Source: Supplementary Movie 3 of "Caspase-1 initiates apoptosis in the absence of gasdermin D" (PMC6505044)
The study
The authors use mouse macrophages and engineered mouse cell lines to ask what happens to cells when the protease caspase-1 is switched on, and how this depends on gasdermin D (GSDMD), a protein that can form pores in the cell membrane, and on other proteins.

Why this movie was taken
It is one of three movies of CL26-iCasp1 cells, a Colon-26 mouse colorectal carcinoma line carrying a caspase-1 that is forced to cluster and become active by the compound AP20187. The other two show wild-type and Gsdmd-knockout cells. Here the cells lack both GSDMD and a second gasdermin, GSDME, and are treated with 50 nM AP20187. Single panel: transmitted-light image in grey, with YO-PRO-1 fluorescence in green. YO-PRO-1 is a dye that cannot enter cells with an intact membrane. The clock printed at top left runs from 0:00 to 3:00, most likely hours:minutes (unit not printed); whether 0:00 is the moment of adding AP20187 is not stated. Scale bar 50 µm.

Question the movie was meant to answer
After caspase-1 is activated in cells without GSDMD and GSDME, how does cell shape change over time, and does the membrane let the dye in?

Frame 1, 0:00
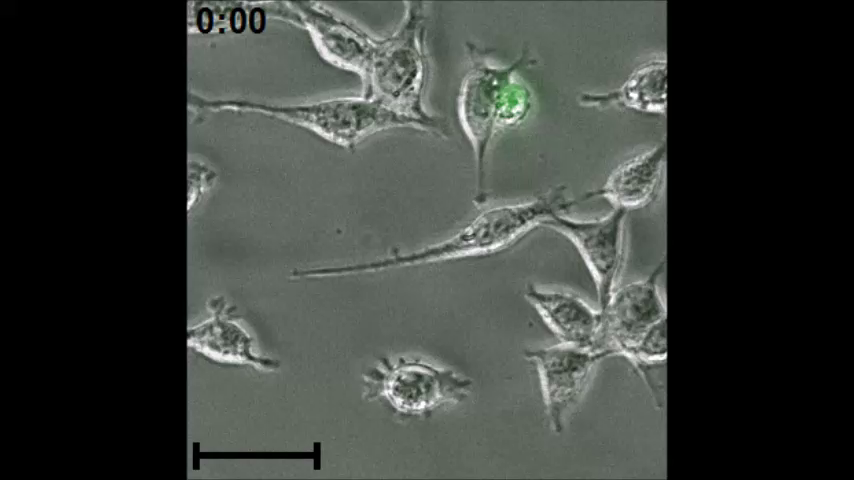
These are colorectal carcinoma cells carrying a caspase-1 that stays inactive until AP20187 pulls its copies together, so that they cleave and activate one another. Normally, active caspase-1 cuts GSDMD, whose freed N-terminal fragments assemble into plasma-membrane pores; the cell swells and lyses within minutes to tens of minutes (pyroptosis). Other work shows that without GSDMD, caspase-1 can still kill by cleaving Bid, which engages mitochondria and caspases-9 and -3. Caspase-3 can then cut GSDME, opening a second route to lysis. With both gasdermins missing, the experiment asks what form death takes and how long the membrane holds. YO-PRO-1 reports this by fluorescing on nucleic acids once it gets in, although channels opened during apoptosis, such as pannexin-1, can also admit it without lysis.

At 0:00 nearly all the cells look healthy and exclude the dye. They are adherent and spread, with spindle or polygonal bodies, long thin processes and contacts with neighbours, so their cytoskeleton and adhesions are still working. One compact cell near the base of the field, ringed by short projections, is less spread, perhaps early in retraction. The one YO-PRO-1-positive body, small and round against a spread cell, is probably a cell that died earlier, so it says little about the response to caspase-1.

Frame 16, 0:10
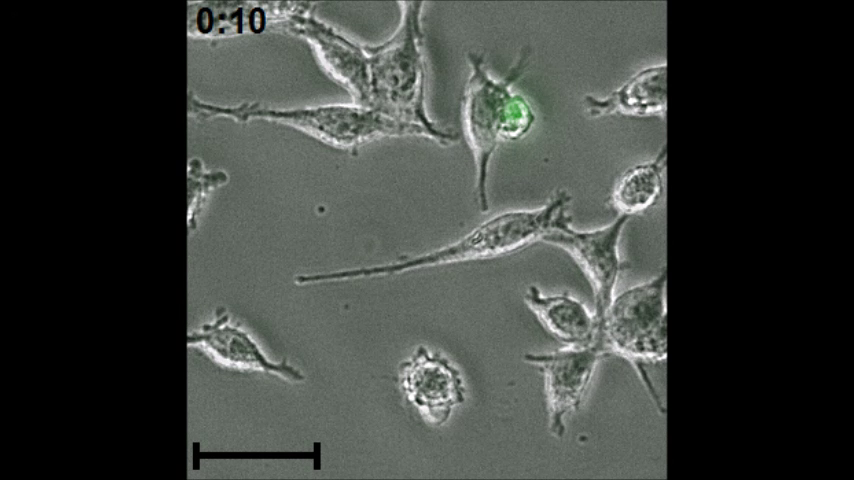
The first cells are pulling in and rounding up, and their membranes still keep YO-PRO-1 out. The compact cell near the base of the field spread out somewhat by 0:05, so its shape at 0:00 was not the start of steady retraction as I suggested. By 0:10 it has drawn in its projections and become a knobbly ball with a larger, pale bulge at one side. This looks like blebbing, in which actomyosin contraction pushes membrane away from weakened cortex. In apoptosis elsewhere, caspase-3 drives this by cleaving ROCK1, and caspase-1 acting through Bid could be switching it on here, though the movie does not show that pathway.

The upper cell of the right-hand group has also rounded and lost its process toward its neighbour, but more smoothly, so ordinary detachment or entry into mitosis remains possible. Most other cells are still spread, so the response, if this is it, is not synchronous. No additional cell has taken up dye, giving no sign of lysis so far.

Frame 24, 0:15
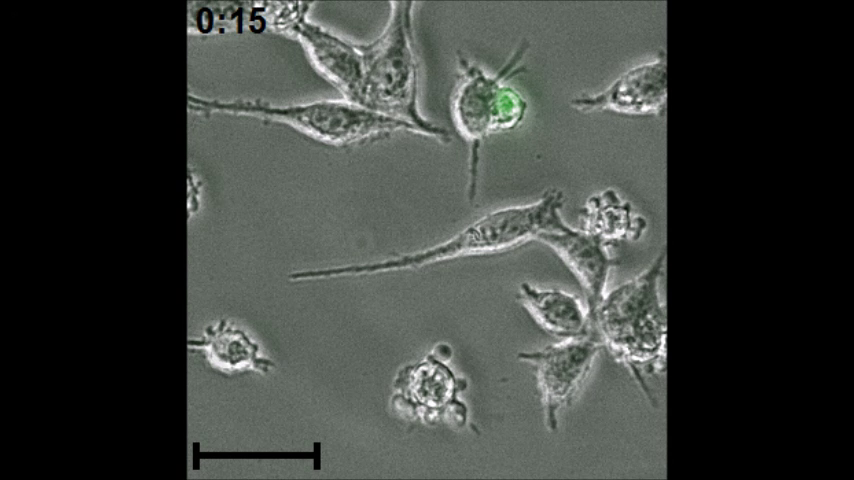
The response is spreading through the population, and it looks like apoptosis: more cells contract and bleb while their membranes still exclude YO-PRO-1. The smoothly rounded cell of the right-hand group has broken into a cluster of blebs within one five-minute step, so the mitosis or simple detachment I allowed for now looks unlikely. The cell near the base has gone further, its compact body now surrounded by several separate rounded blebs. Collapse has also begun at the margins: a cell above the upper-left group is now a knobbly ball, and blebs line the lower border of the crowd at the right edge. The lower-left spindle cell has drawn in its tapering ends, and the cell beside the old dye-positive body has rounded up, leaving a thin process behind.

Repeated blebs around a shrinking body suggest strong actomyosin contraction under an intact membrane, whereas pyroptotic cells typically balloon and take up dye. Caspase-3 downstream of caspase-1 is the probable driver, but is not measured here. The long spindle cell and much of the upper-left group remain spread, so individual cells probably cross the death threshold at different times.

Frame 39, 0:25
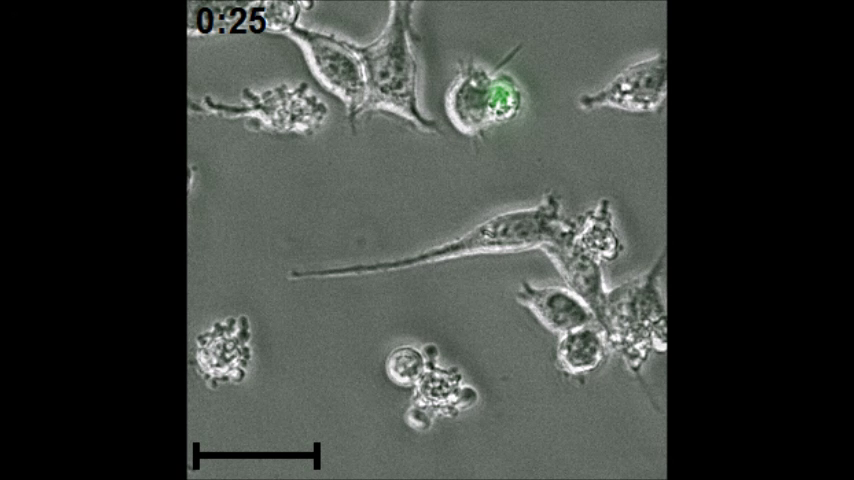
Each cell seems to wait for a variable time and then collapse abruptly, still without becoming leaky. The spindle cell of the upper-left group was fully spread at 0:20, yet by 0:25 it is a contracted mass of small blebs trailing a remnant of its process. In the same step the lowest cell of the right-hand group lost its attachments and rounded up; the lower-left cell had become a bleb cluster by 0:20. In other cells, mitochondrial permeabilisation is followed by caspase-3 activation within minutes after a variable delay, so a similar switch could explain this timing, though neither step is measured here.

The cell near the base now carries a large, smooth sphere beside its knobbly body, probably a merged or enlarged bleb on its way to becoming an apoptotic body. Like the newly collapsed cells, it excludes YO-PRO-1, so the violent shape change has not opened a detectable path for the dye. The long spindle cell remains spread.

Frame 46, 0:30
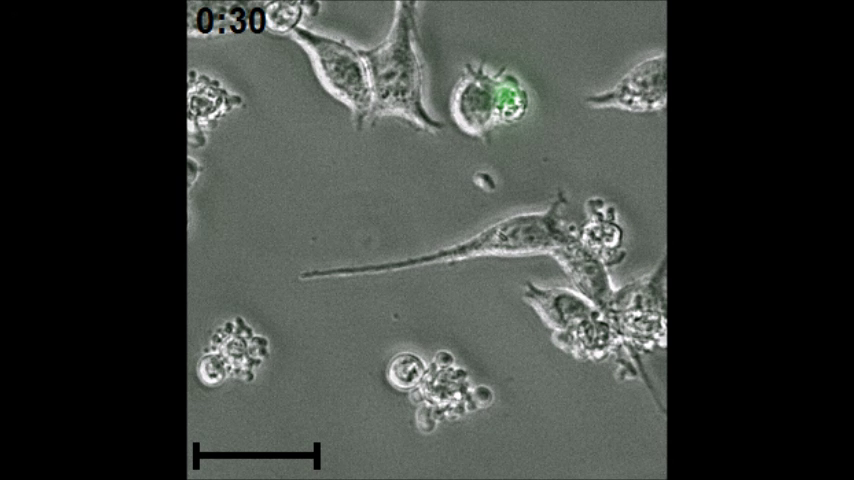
The dying cells are following the same order of events, each on its own schedule. The lowest cell of the right-hand group, a smooth ball at 0:25, is now a blebbing mass, repeating the step its upper neighbour took between 0:10 and 0:15. Further along, the lower-left cell has formed a large smooth sphere beside its knobbly body, about ten minutes after its first blebs, much as the cell near the base did. Such spheres probably form where membrane has come away from the cortex and cytoplasm has been squeezed in, and may later separate as apoptotic bodies.

The collapsed cell of the upper-left group now appears at the field's edge, toward where its leftover process led. That tether probably reeled it in once its other attachments failed, though it may simply have drifted.

No further cell admits YO-PRO-1, so even the most advanced still have a barrier. The long spindle cell remains spread.

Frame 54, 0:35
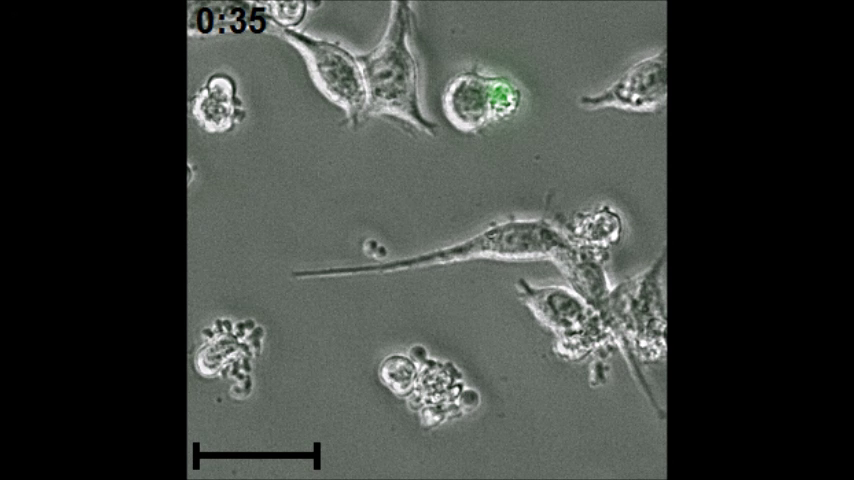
The already collapsed cells are still remodelling, so their cortex is probably still contractile and their membrane still sealed. In the lower-left cell the smooth sphere no longer stands apart: it and the body now share one oval outline, while small blebs line up in short, beaded strings on the other side. Cytoplasm has probably flowed back between sphere and body, although a loosely attached cell could also have rolled. This weakens my idea that such spheres are simply on their way to separating; the cell near the base still holds its own. The strings resemble the beaded protrusions from which dying monocytes shear off apoptotic bodies (PMC4490561). None breaks off this cell, but a short beaded cluster that hung beneath the right-hand group at 0:30 is now almost clear of it, probably a fragment being shed.

The collapsed upper-left cell has become more compact and pushed out a large, smooth bulge. It has moved back from the edge with no tether visible, so drift now explains its earlier displacement better than reeling in.

Blebs in the right-hand group have also rearranged. No new cell admits YO-PRO-1, and the long spindle cell remains spread.

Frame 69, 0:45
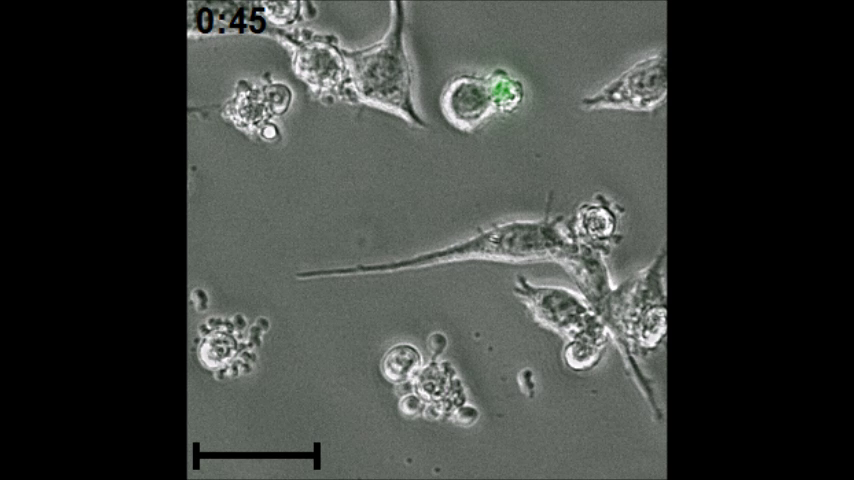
Another cell has crossed its threshold. The left-hand cell of the upper spread pair, still flat and elongated at 0:40, has contracted into a knobbly, blebbing body by 0:45. It still clings to its neighbour, which remains spread, so direct contact does not make the two cells collapse together. This fits a switch thrown inside each cell, probably set by its own levels of active caspase-1 and downstream factors.

The cells that collapsed earlier are subdividing. The lowest right-hand cell has gathered a large smooth sphere, about fifteen minutes after its first blebs. The cell near the base now carries several spheres, one on a narrow stalk, which looks like a step toward pinching off. Small beaded clusters drift free and are probably apoptotic bodies: one hung just beneath the right-hand group at 0:35 and was clear of it by 0:40, so its final release took no more than five minutes.

No newly collapsed cell, sphere or drifting cluster shows YO-PRO-1 signal, so contraction and fragmentation are still proceeding without detectable membrane permeability. The long spindle cell holds out.

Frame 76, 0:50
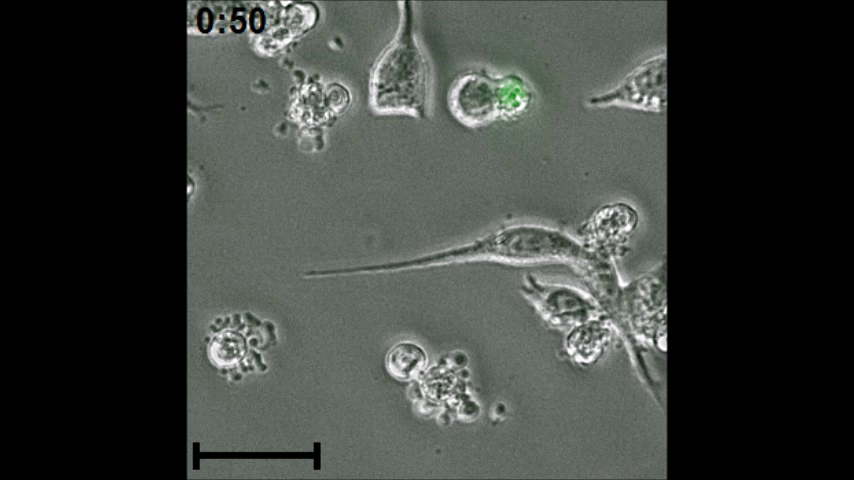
The newly collapsed cell of the upper pair has lost its hold on its neighbour. The blebbing body now in the gap is probably the older one, recognisable by its large sphere, which has drifted in. The newly collapsed cell has probably pulled back along its remaining process to the upper margin, where another cell had already rounded up. The crowding there and the five-minute step leave these identities uncertain. The neighbour has kept its upward process but drawn in its lower corner, leaving a short, straight lower edge. Losing a mechanical partner could explain this retraction, though it may be the start of its own collapse.

Bleb remodelling goes on in both directions. The lowest right-hand cell's smooth sphere has given way to a knobbly mass, and the stalked sphere near the base no longer stands out, so reading that stalk as a step toward pinching off was too firm: reabsorption, rotation or release could each explain it.

YO-PRO-1 still marks only the old dead body, so the membranes hold through this reshaping. The long spindle cell remains spread.

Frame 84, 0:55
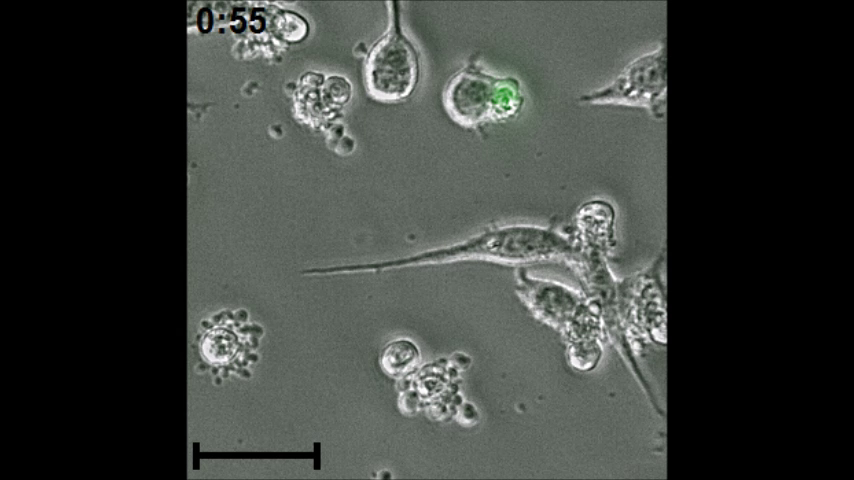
The remaining cell of the upper pair is losing its last grip on the substrate. At 0:50 it still had a straight lower edge held between two corners; by 0:55 both corners have let go and the body is a smooth teardrop on its upward process, with a thicker bright halo that suggests it has rounded up in height. Contractile tension is probably now outpulling its adhesions. This favours the start of its own collapse over a local response to losing its neighbour, but it has not blebbed, so simple detachment is not excluded.

In the lowest right-hand cell, a large smooth sphere is back after being absent at 0:50. Repeated inflation and retraction would suit a cortex that still contracts within a sealed membrane, though rotation could also hide and reveal a sphere.

Neither the retracting cell nor the blebbing ones have taken up YO-PRO-1, and the long spindle cell is still spread.

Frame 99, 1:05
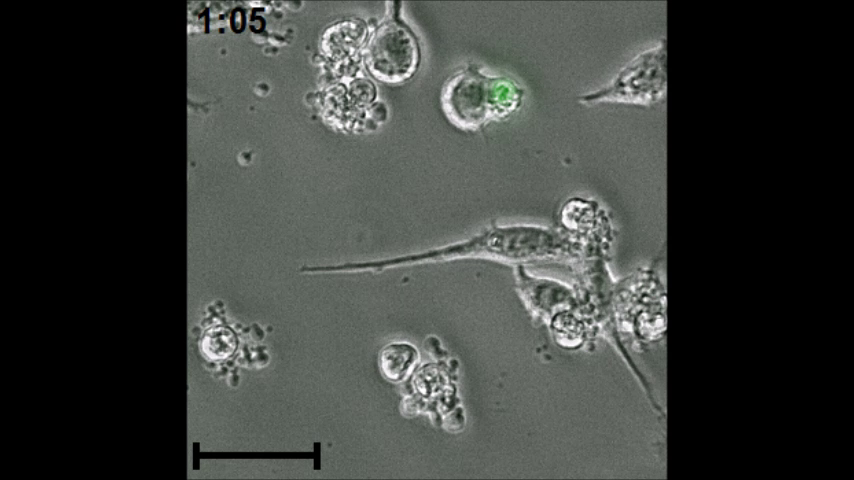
The upper cell that lost its grip at 0:55 is being drawn toward its one remaining anchor: its body rises as its upward process shortens, and it becomes nearly spherical. The process is probably still under tension. Yet its outline has stayed smooth for ten minutes, whereas some earlier cells went from smooth ball to blebs within five. The cell beside the old dead body has also stayed rounded and smooth since about 0:15, so rounding need not lead quickly to blebbing, and imminent collapse of the upper cell is less certain than I suggested.

A blebbing cell has moved in from the upper-left edge and now touches both this cell and the older bleb cluster, most likely by drifting, since loosely attached neighbours shift too. It leaves small bodies behind, possibly shed fragments. The right-edge cell is now clearly a knobbly mass with a sphere. The lower-left cell's blebs have spread into looser clusters, consistent with fragmentation.

YO-PRO-1 still enters no additional cell or fragment, and the long spindle cell remains spread.

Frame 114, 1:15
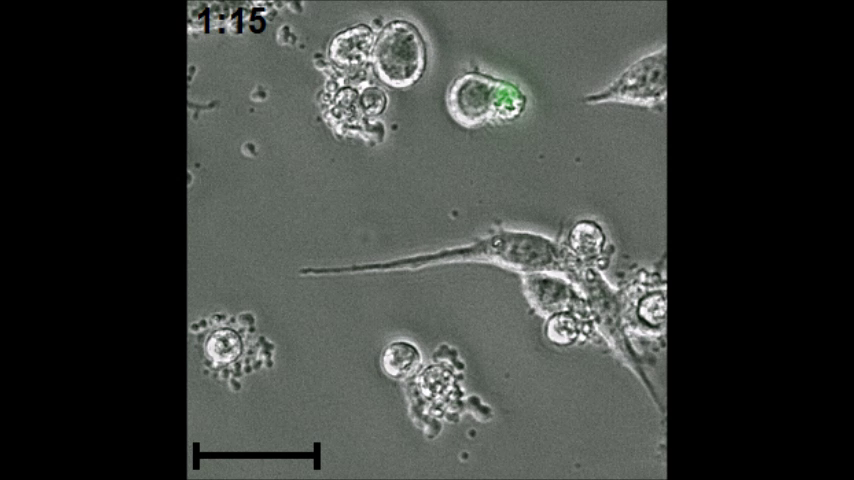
Several dying cells are settling into a common late form: one smooth, phase-bright sphere beside or ringed by small beads. Both blebbing cells of the right-hand group and the right-edge cell now show rounder, more distinct spheres, while the irregular sphere near the base becomes circular and the lower-left one persists. Vigorous bleb turnover may be giving way to a relaxed cortex around a still-sealed membrane, perhaps as ATP falls. Beaded strings around the base cell still change shape, so movement has not stopped.

The upper smooth cell lost its visible process by 1:10, leaving only a short peak, and was an unanchored oval by 1:15. The process withdrew or broke, but twenty minutes of smooth outline show that losing anchorage does not quickly trigger blebbing here.

YO-PRO-1 still enters no additional cell. The long spindle cell is not the only holdout: the cell beneath it, the one with a long trailing process and the upper right-edge cell also remain spread.

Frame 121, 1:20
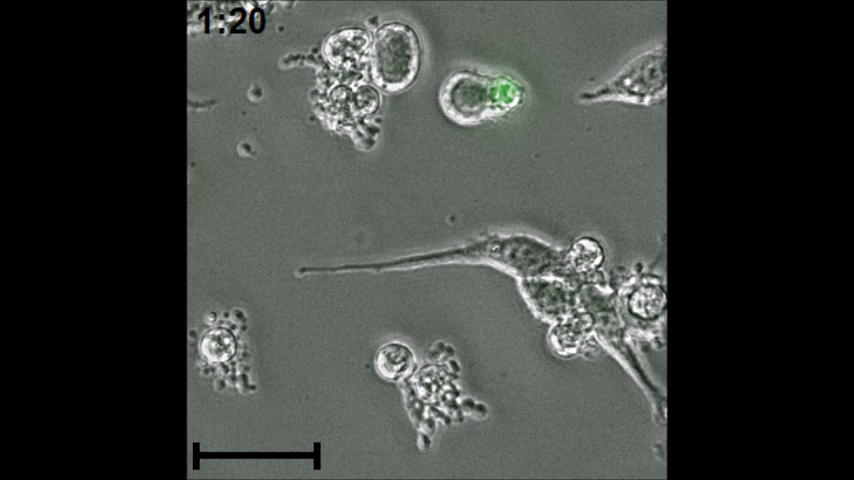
The late spheres are not yet a settled end state. The lowest right-hand cell, a single smooth sphere with small beads at 1:15, now has a second rounded lobe pressing toward its spread neighbours. Renewed bulging would mean that its cortex still generates tension or that cytoplasm is still flowing between lobes, though rotation could also bring a hidden lobe into view. This weakens my suggestion that the cortex is relaxing as ATP falls, at least for this cell; the other spheres stay round.

Beside them, the cell with the long trailing process has slightly shortened and sharpened its upper edge, possibly an early retraction, but its process still anchors it. The upper-left bleb cluster now has a beaded string at its side; a free cluster nearby has gone, so the string may be captured fragments, not a new protrusion.

The two smooth rounded cells still have not blebbed, and YO-PRO-1 remains confined to the old dead body, so even these remodelling membranes hold.

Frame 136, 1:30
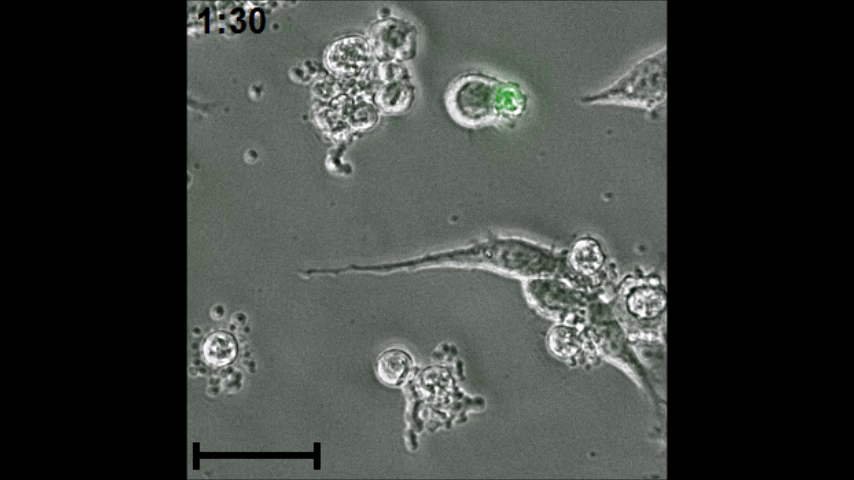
The smooth upper cell has split into two lobes, and the pattern resembles cell division at least as much as apoptotic collapse. It stayed rounded and unblebbed from about 0:55, had become an oval by 1:15, and by 1:25 was pinched across its long axis into two similar halves. Mitotic rounding, elongation and furrowing by an actomyosin ring would explain that order, so its earlier detachment may have been mitotic rather than a stalled death response. By 1:30 the halves are irregular and the lower one is itself subdivided. Daughter cells often bleb briefly during cytokinesis, but apoptosis may have begun, or caused the whole split; without a chromosome marker, the movie cannot decide yet.

The second lobe of the lowest right-hand cell was gone by 1:25, leaving one smooth sphere with beads, so that bulge was transient or rotated out of view.

YO-PRO-1 enters neither new lobe nor any other additional cell, so splitting has caused no detectable leak. The long spindle cell remains spread.

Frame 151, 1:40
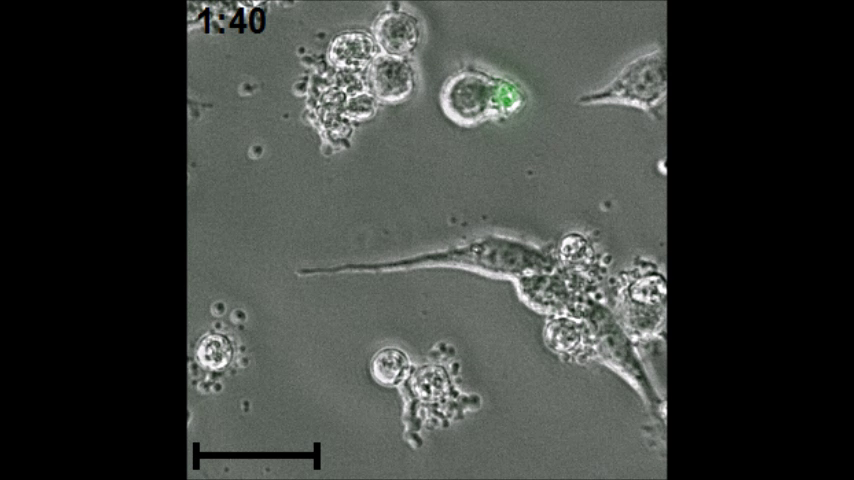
The smooth upper cell most likely divided. Its two halves, irregular at 1:30 with the lower one subdivided, did not fragment further: by 1:35 the lower half was a single angular body, and by 1:40 both are round, smooth and similar in size. Brief cortical blebbing that settles after furrowing is common in mitosis, whereas the collapsed cells here kept bleb clusters or beads. A cell that completes division more than 90 minutes into the recording had probably not crossed the death threshold, perhaps because it carries little active caspase-1; whether the daughters re-spread will test this.

Meanwhile the collapsed cells keep remodelling. The upper right-hand cell's sphere has shrunk while beads spread over its spread neighbour, and the lowest cell again formed and lost a second lobe, so contractile or fluid-driven shape change probably continues. The lower-left cell's beads have scattered further, fitting fragmentation.

YO-PRO-1 remains in the old body alone, and the long spindle cell stays spread.

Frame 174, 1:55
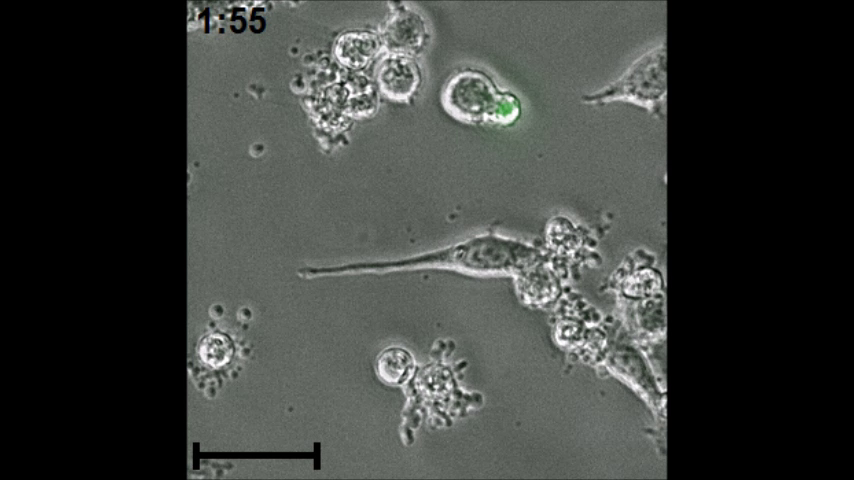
Two of the late holdouts are now giving up their spread shape. The cell beneath the long spindle cell was still flattened at 1:40, then drew in over about fifteen minutes into a rough-surfaced ball. At the same time, the cell with the long trailing process pulled back its upper end, opening a gap between them, though its process still anchors it. Rising contractility or failing adhesions probably drive both changes, and losing a shared contact could have let the second cell recoil. Neither shows clear blebs of its own, and after the probable division above, the rounded cell could also be entering mitosis.

The two presumed daughters stay whole, and short projections now extend from them, with the upper one looking less refractile and perhaps flatter. That hints at early re-spreading and supports division, though they remain largely round.

Older collapsed cells keep changing lobes and beads, and YO-PRO-1 still marks only the old dead body, so retraction has not made these cells detectably leaky.

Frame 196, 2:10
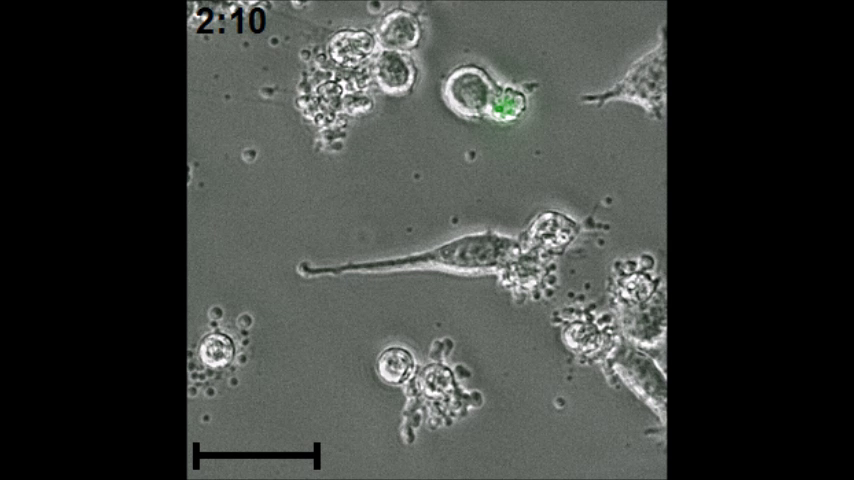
The cell beneath the long spindle cell is now more likely dying than preparing to divide. Its ball grew knobbly by 2:00, smoothed partly by 2:05, and by 2:10 was a mass of small blebs. That looks like the contractile collapse seen in earlier cells, still without YO-PRO-1 uptake, though some beads may belong to neighbours.

Older bleb clusters are consolidating: the lowest right-hand cell's two lobes give way to one sphere, and the upper right-hand cell becomes a broader oval. Cytoplasm has probably been drawn back into fewer compartments within a sealed membrane, although rotation remains possible.

The presumed daughters are rounder again and their projections less evident, so my hint of re-spreading is not supported.

The YO-PRO-1-positive body has become knobbly, yet its signal grows neither dimmer nor patchier, so the corpse is probably turning or being reshaped against its neighbour, with no sign that its nucleic acid is being lost. That smooth neighbour excludes the dye, and the long spindle cell stays spread.

